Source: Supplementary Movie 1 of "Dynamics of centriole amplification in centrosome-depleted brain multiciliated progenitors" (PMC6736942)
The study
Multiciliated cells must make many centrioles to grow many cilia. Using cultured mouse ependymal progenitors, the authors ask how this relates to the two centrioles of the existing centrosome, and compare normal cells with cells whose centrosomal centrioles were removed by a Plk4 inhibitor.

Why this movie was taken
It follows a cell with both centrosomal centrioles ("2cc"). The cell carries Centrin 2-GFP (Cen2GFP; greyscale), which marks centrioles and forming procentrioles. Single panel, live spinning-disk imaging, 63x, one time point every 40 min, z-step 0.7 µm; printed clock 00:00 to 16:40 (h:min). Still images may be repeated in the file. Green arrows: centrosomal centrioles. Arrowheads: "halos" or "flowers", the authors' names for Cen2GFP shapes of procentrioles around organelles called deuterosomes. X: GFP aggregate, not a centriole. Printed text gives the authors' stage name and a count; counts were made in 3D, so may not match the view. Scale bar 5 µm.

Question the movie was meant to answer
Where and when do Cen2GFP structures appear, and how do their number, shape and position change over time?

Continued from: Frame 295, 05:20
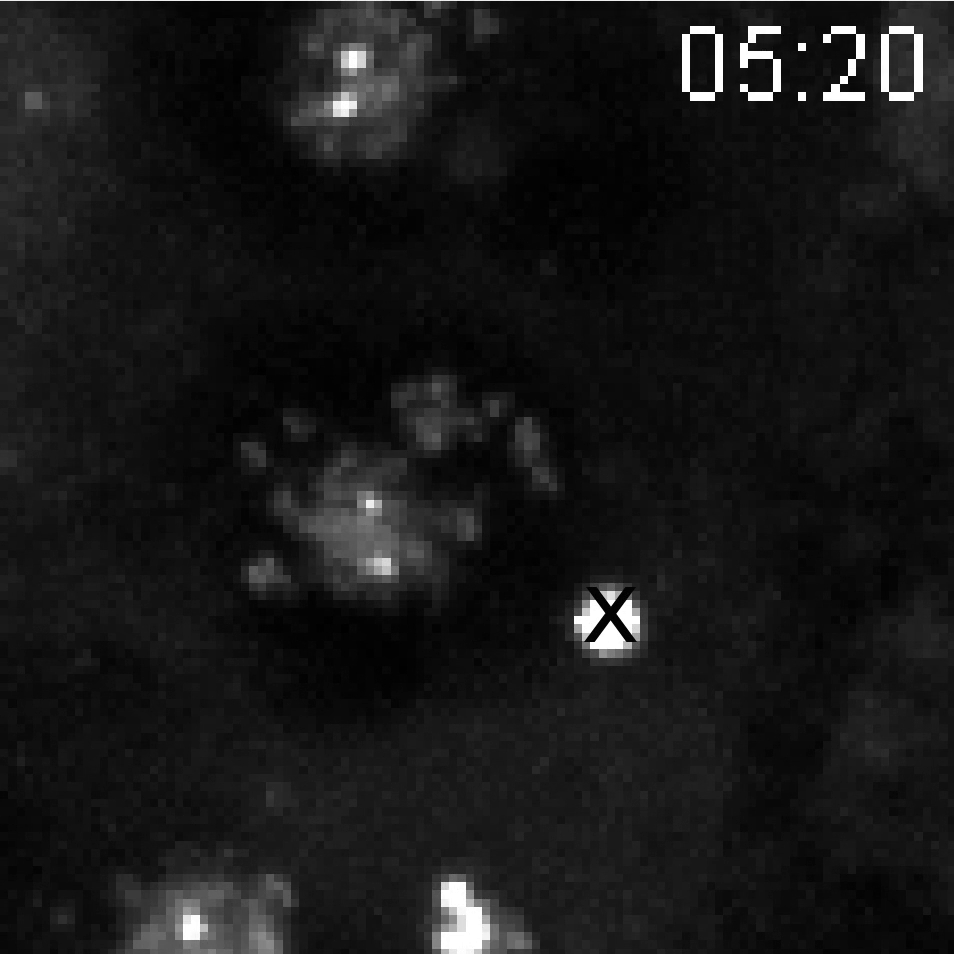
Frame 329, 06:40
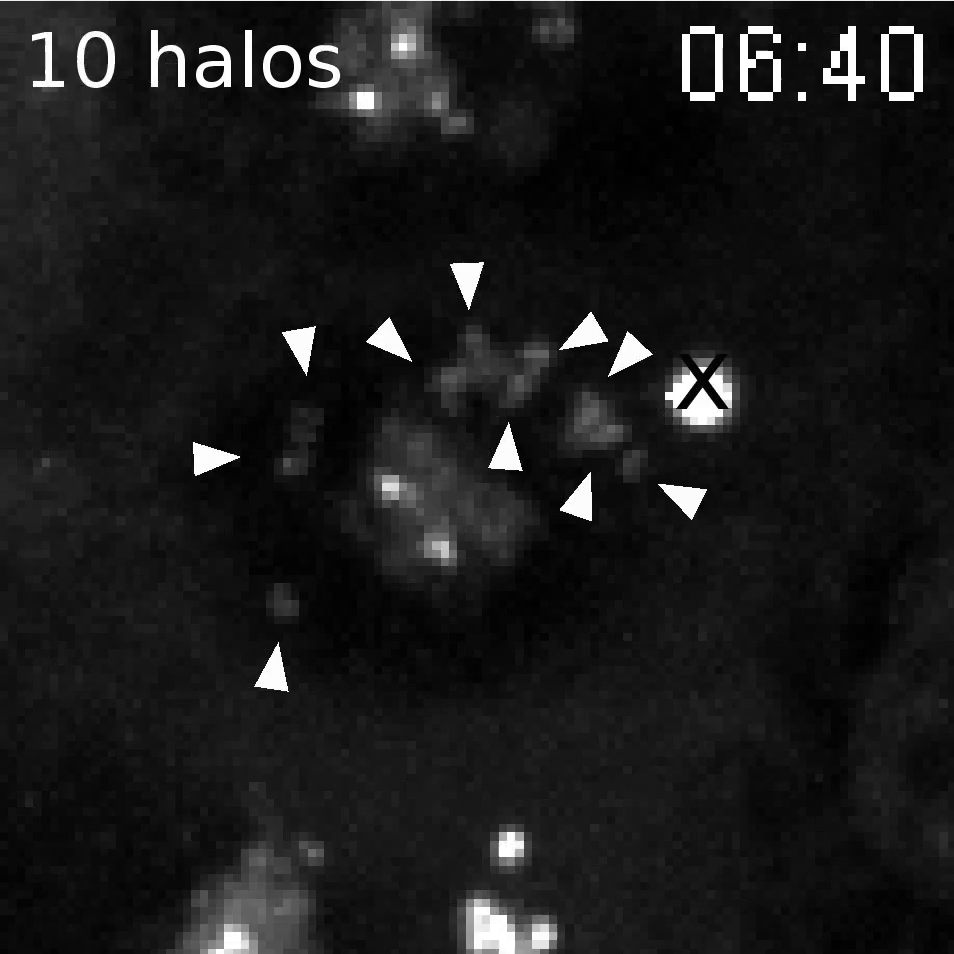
The cell is still in amplification and adding procentriole-bearing deuterosomes at an uneven pace: the count goes from seven at 04:40 to eight at 06:00, then ten at 06:40. All ten marked halos now lie outside the Cen2GFP cloud, about 2.7–5.5 µm from the nearer centriole, with seven crowded on one side. Most remain dim, so their procentrioles probably still hold little centrin.

The cloud itself has weakened. Its glow around the centrosome is about a third lower than at 04:00, while a neighbour's cloud changed much less, so bleaching is unlikely to explain it all. Centrin may be passing into halos, or the cloud may be spreading out. The break-up I described at 05:20 was not one-way, however: at 06:00 a curved arm joined the cloud to halos on the crowded side, and by 06:40 a gap had replaced it. Deuterosomes may mature along such arms and then separate, though cloud retraction would look alike.

The halo near the lower centriole, if it is the same one, has moved from about 2 µm away at 04:40 to just over 4 µm and become fainter, which weakens my suggestion that it was loading centrin. The centrioles are now about 2.1 µm apart, with no resolved halo on either.

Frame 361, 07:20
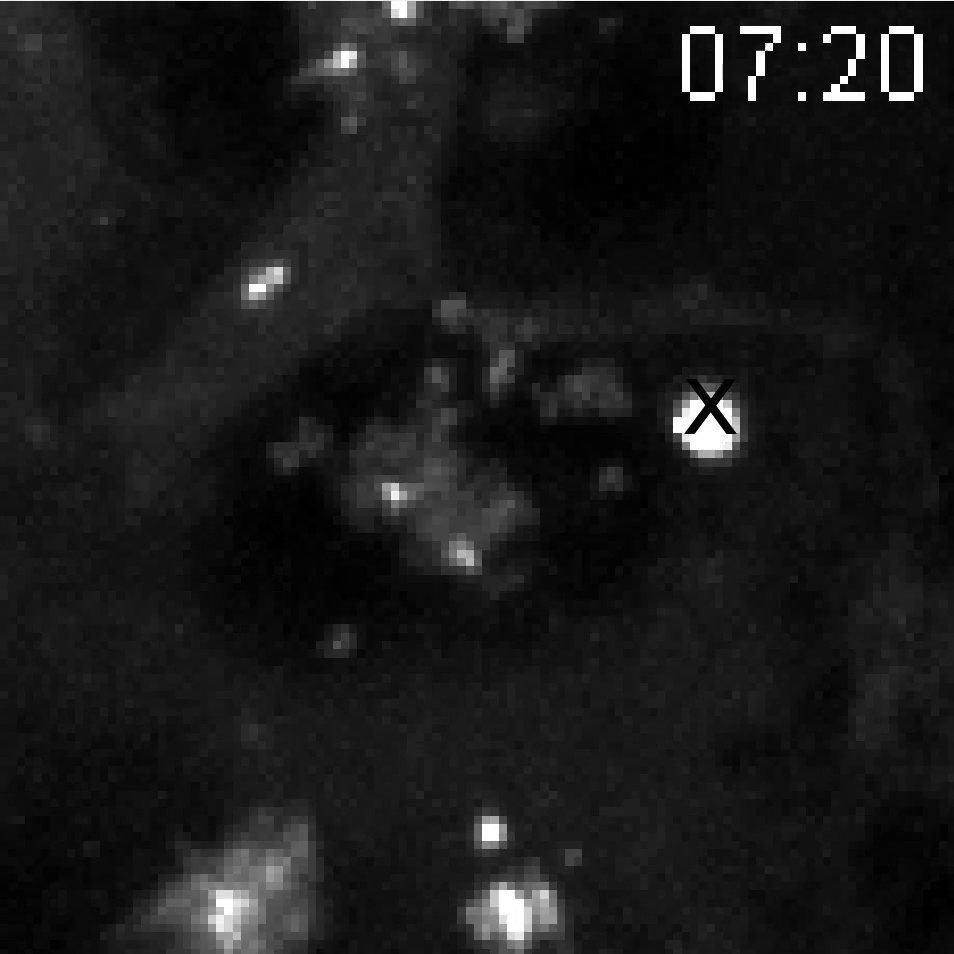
The cell keeps its procentriole-bearing deuterosomes and is rearranging them around the centrosome without carrying them farther out or maturing them together. The group that was crowded on one side at 06:40 has opened out: separate small bodies and one elongated cluster now lie where the joined ones were, about 3–5.5 µm from the nearer centriole, much the same range as before. They remain dim with no clear rings, so growth phase has probably not begun. No count is printed, so I cannot say whether halos were added.

A short column of Cen2GFP again links the cloud to this side, so contact with the cloud comes and goes, by new material emerging, halos moving back or overlap. The isolated halo near the lower centriole, if the same one, has moved sideways by about 1.5 µm while staying about 4 µm away, which argues against steady outward travel.

The centrioles are nearly 2.5 µm apart, loosening gradually, with no resolved halo on either. A neighbour's close pair of foci, probably centrioles without a cloud, has come into view.

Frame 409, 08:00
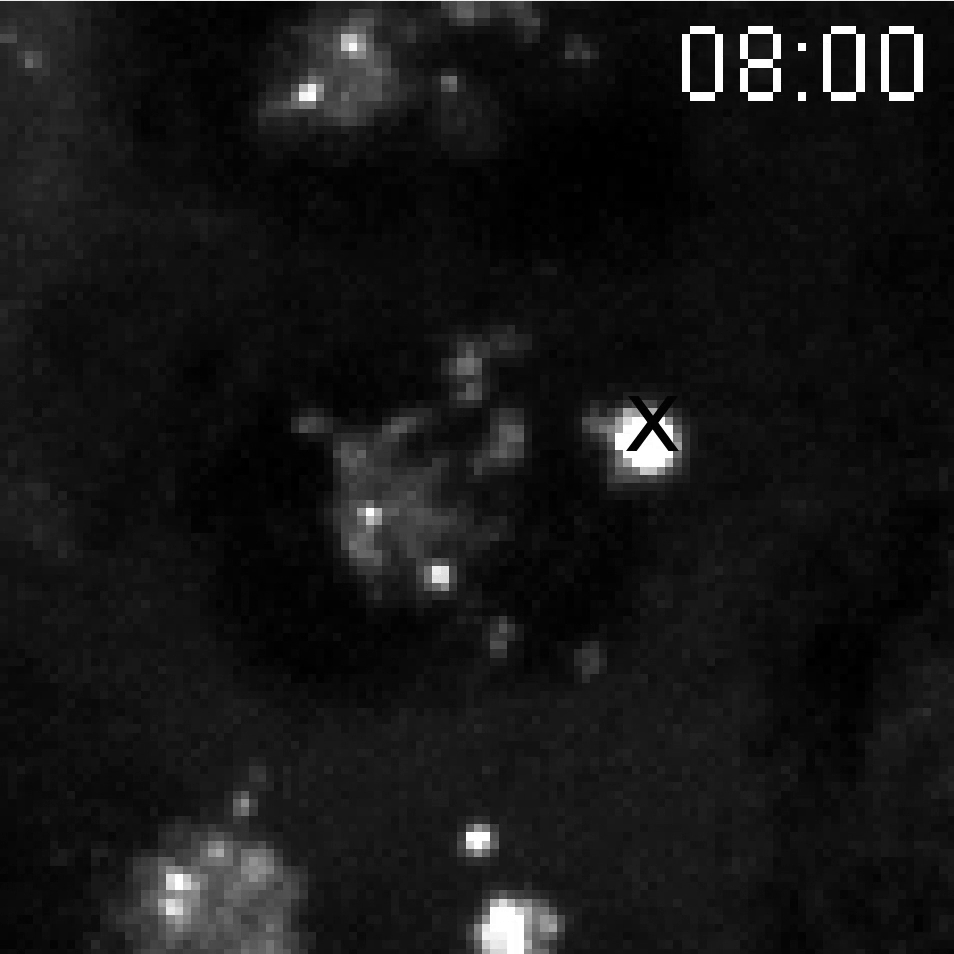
The cell is still in amplification, and it appears to be redistributing its deuterosomes around the centrosome instead of dispersing them outward. The elongated cluster last seen about 5.5 µm from the lower centriole has no counterpart there; a similar body now lies about 4 µm away. The GFP aggregate also drew closer to the centrosome, by nearly 1 µm, so part of this may be a general cytoplasmic shift.

Two faint bodies now lie beyond the lower centriole, about 2.3 and 4.6 µm out, while the isolated halo on that side is gone from its old place. They could be relocated or newly detectable halos; 40 min is too long to tell.

The Cen2GFP cloud has become stranded and lies mostly around the upper centriole, leaving the lower one nearly bare and compact, with no attached halo. The centrioles remain about 2.4 µm apart, so their separation has paused. A neighbour's cloud now contains several foci with small bodies just outside, suggesting that it too is amplifying.

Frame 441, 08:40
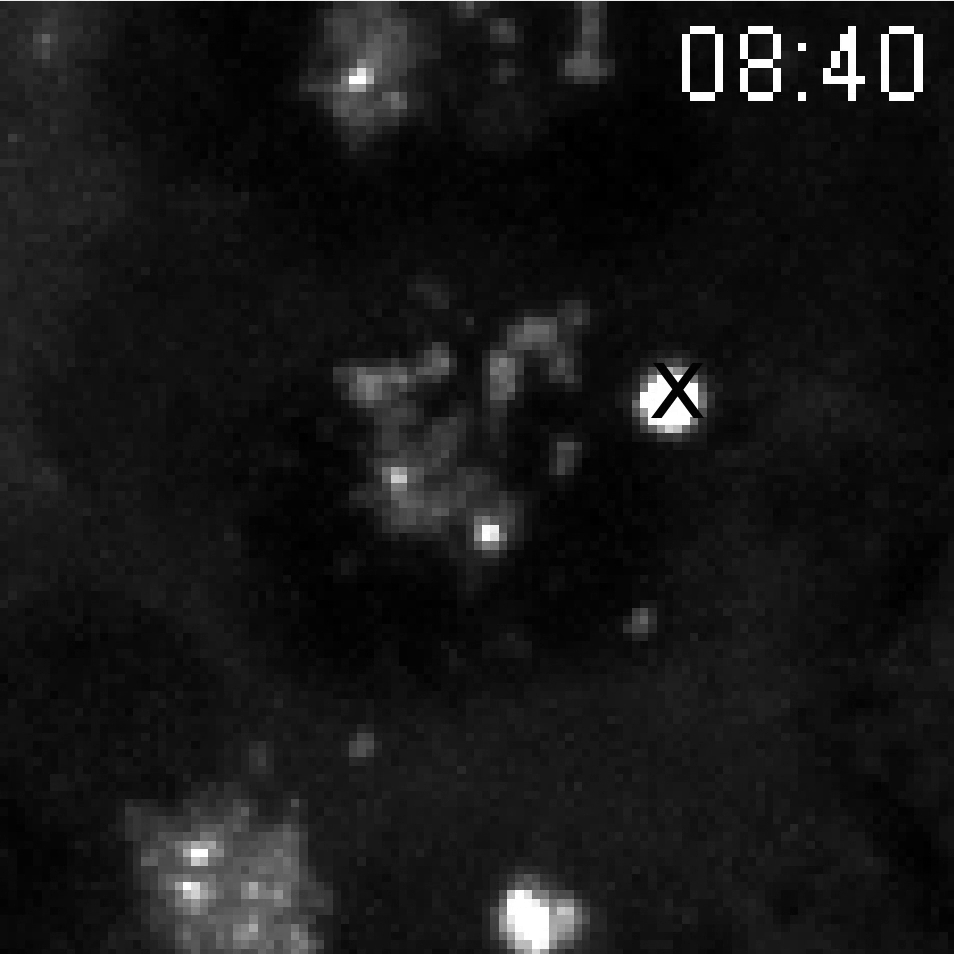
The cell is still in amplification, and Cen2GFP structures are gathering at the outer edge of the centrosomal cloud. The separate bodies there at 08:00 have given way to a lumpy arch, about 4–6 µm from the nearer centriole, and a knotted branch that still joins the cloud. The arch may be several deuterosomes lying close together, but no rings are resolved and no count is printed, so it does not prove new production. The branch again places assembling structures in contact with the cloud, though centrin-rich material alone could look similar.

The outer body beyond the lower centriole stays about 4.6 µm from it while both shift in the same direction by nearly the same amount. It is therefore probably one persistent halo, moving with the surrounding cytoplasm. The nearer one has left view or moved.

The cloud again reaches the lower centriole, so its lopsidedness at 08:00 was temporary. The centrioles are farther apart, about 2.8 µm, without a resolved halo on either. A neighbour's cloud has become more speckled, strengthening the idea that it too is amplifying.

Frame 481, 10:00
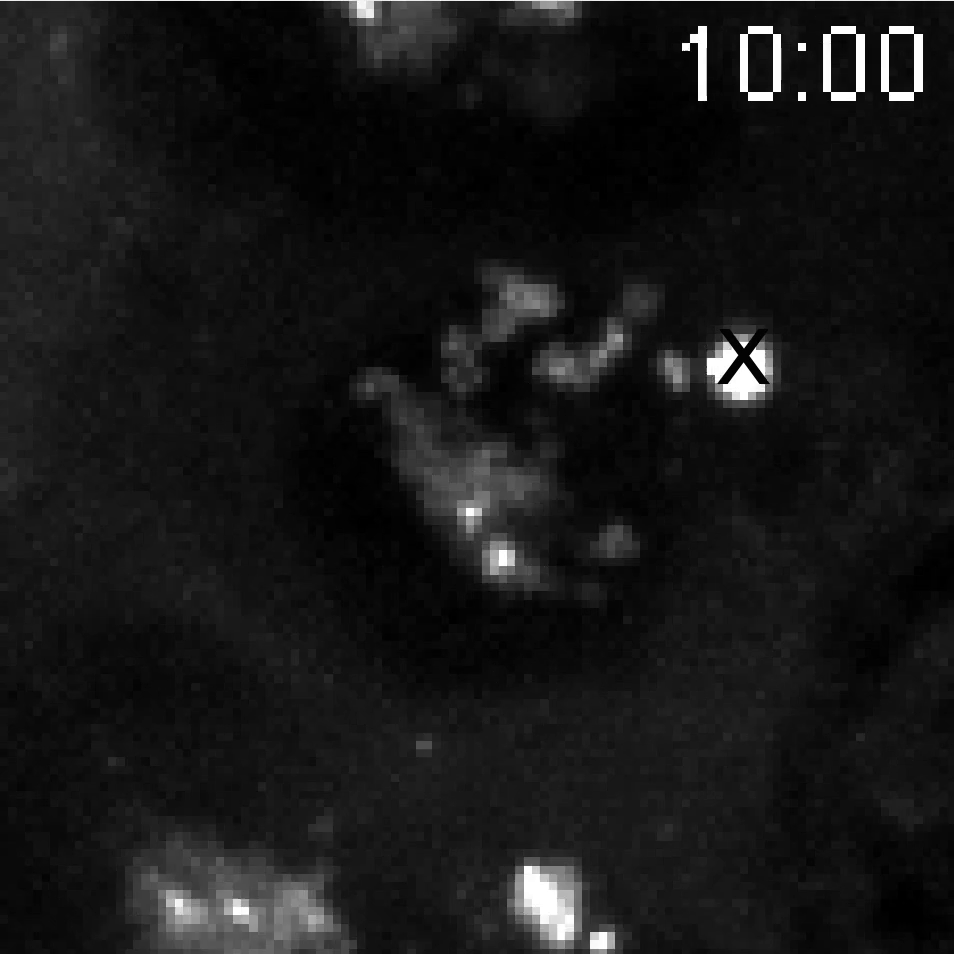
The cell is still adding procentriole-bearing deuterosomes: the count reaches 14 halos at 09:20, up from ten at 06:40, which averages one more per 40 min, though with no counts between them the pace may have varied. Several marked halos lie in the lumpy arch region, so the arch I left undecided at 08:40 probably held clustered deuterosomes. By 10:00 this cluster has opened into elongated groups and single bodies about 4.5–7 µm from the nearer centriole. The brightest stand out more clearly, perhaps because their procentrioles are gaining centrin, but without resolved rings I would not call this growth phase. The GFP aggregate also moved outward after 08:40, so the spread is not evidence of specific transport.

The centrioles have come back together, from about 2.8 to 2.2 to 1.5 µm, so their earlier separation was reversible rather than progressive disengagement. The cloud is drawn into a tapering arm, with both centrioles along the edge facing away from most halos. Neither carries a resolved halo.

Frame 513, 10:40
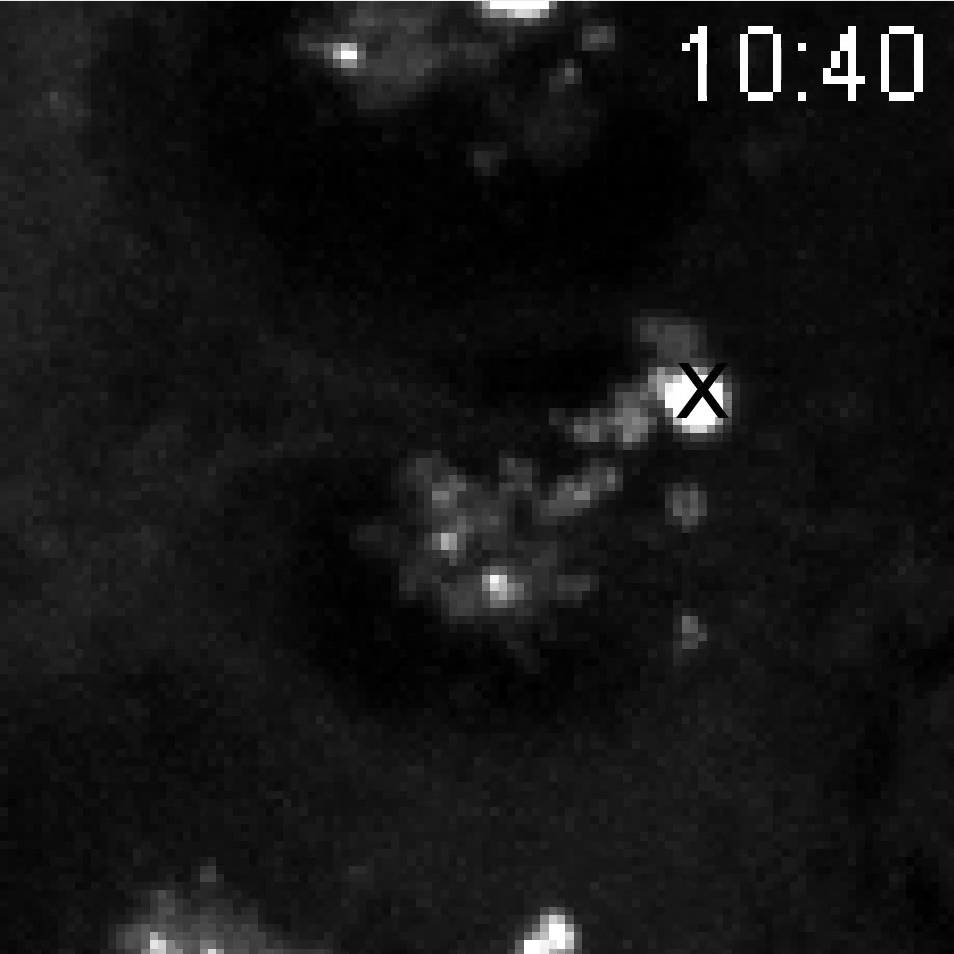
The cell is still in amplification, and its deuterosomes have been rearranged from groups facing the centrioles into a file of bodies between the centrosome and the GFP aggregate. The elongated groups about 5 µm out at 10:00 have left their old places. Similar bodies now lie nearer the cloud or beside the aggregate, which itself moved closer to the centrosome, so general cytoplasmic movement probably contributes.

Two separate bodies now lie just over 5 µm beyond the lower centriole. One has a dim centre inside a Cen2GFP rim, the clearest halo in this view so far, as expected if procentrioles surround a deuterosome core. One of them may be the body that lay about 3 µm out at 10:00, but the gap is too long to match them.

The cloud's tapering arm is gone, replaced by short, granular lobes around both centrioles. These could be centrin-rich material or assembling halos. The centrioles remain close, about 1.7 µm apart, with no resolved halo attached. Without a printed count, new production cannot be judged.

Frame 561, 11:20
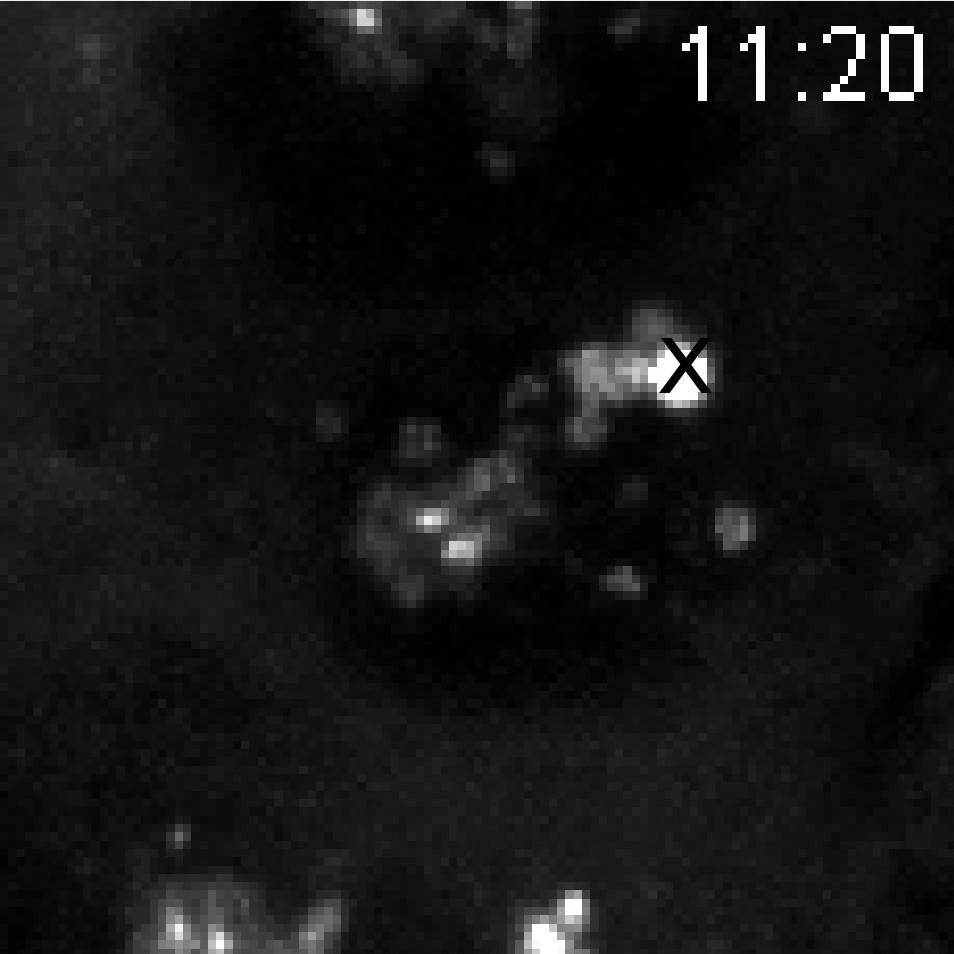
The cell is still in amplification, and more of its Cen2GFP structures are becoming recognisable as halos. A small body with a dim centre now stands apart from the cloud, about 2.1 µm from the upper centriole. A granular lobe lay in the same direction at 10:40, reaching about 1.7 µm out, so a deuterosome may have been hidden there and been uncovered as surrounding centrin receded, with little outward travel. This favours assembling halos within at least one lobe, but arrival from another plane is possible. A second, open-centred body lies between the centrosome and the aggregate, where the file has regrouped.

The two bodies beyond the lower centriole, if the same ones, have changed distance in opposite ways: one is larger and brighter at about 7.4 µm, the other about 4.5 µm away. The aggregate and centrosome shifted together, so bulk movement alone does not explain this. Brightening in one body could reflect centrin loading, but does not establish growth phase.

The centrioles have closed to about 1.1 µm. The lower looks broader, but no attached halo is resolved. Without a printed count, new production cannot be judged.

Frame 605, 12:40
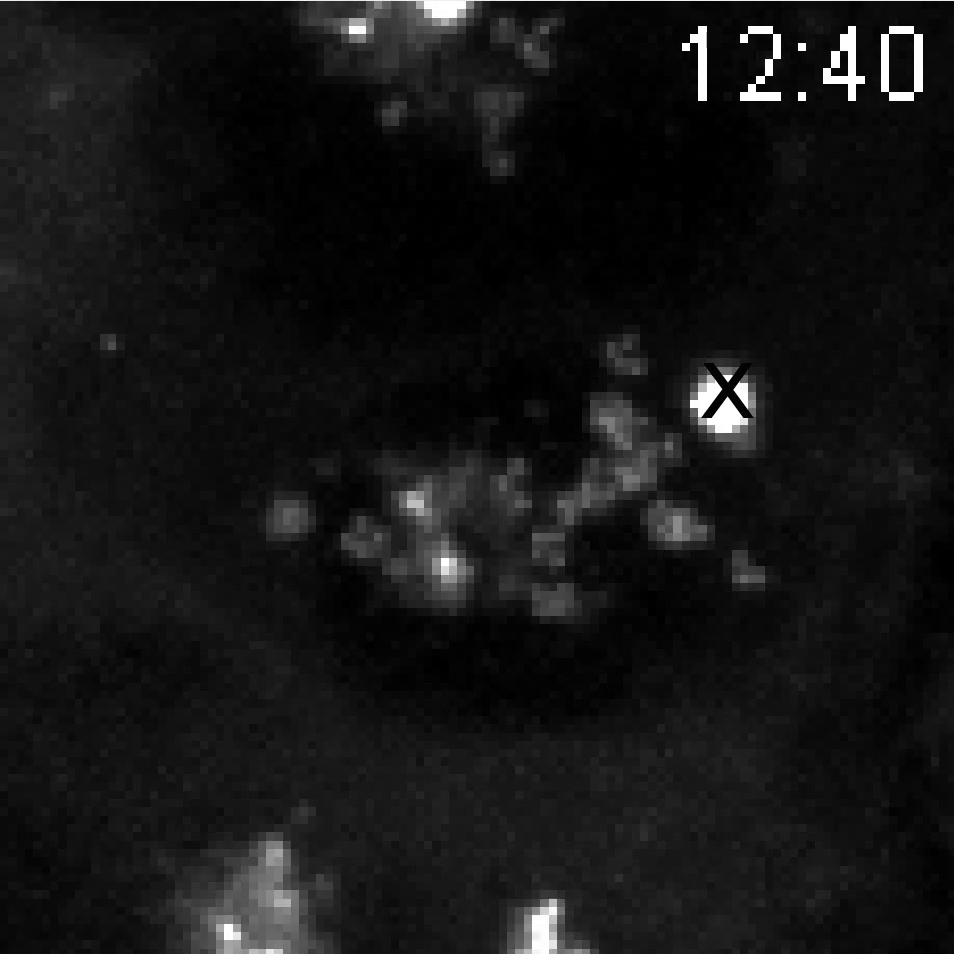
The cell is still in amplification and rearranging its procentriole-bearing deuterosomes, which now flank the centrosome on both sides. A single lobe about 1.5 µm from the upper centriole at 12:00 is replaced by 12:40 with two separate bodies, about 1.8 and 3.3 µm out; the nearer has a dim centre, as a halo should. Procentrioles may have been assembling inside that lobe, though halos could also have arrived from another plane.

On the opposite side, fragments at 12:00 become a branched chain of small bodies running back toward the cloud, probably clustered deuterosomes. The GFP aggregate, touching this material at 11:20, now stands clear of it, so their contact was probably incidental.

The bright outer body at 11:20 cannot be followed reliably, which weakens my suggestion of centrin loading in it. The centrioles have moved apart again, from 1.1 to about 1.6 and then 1.8 µm. The lower one carries a broader glow, but no attached halo is resolved. Without a printed count, new production cannot be judged.

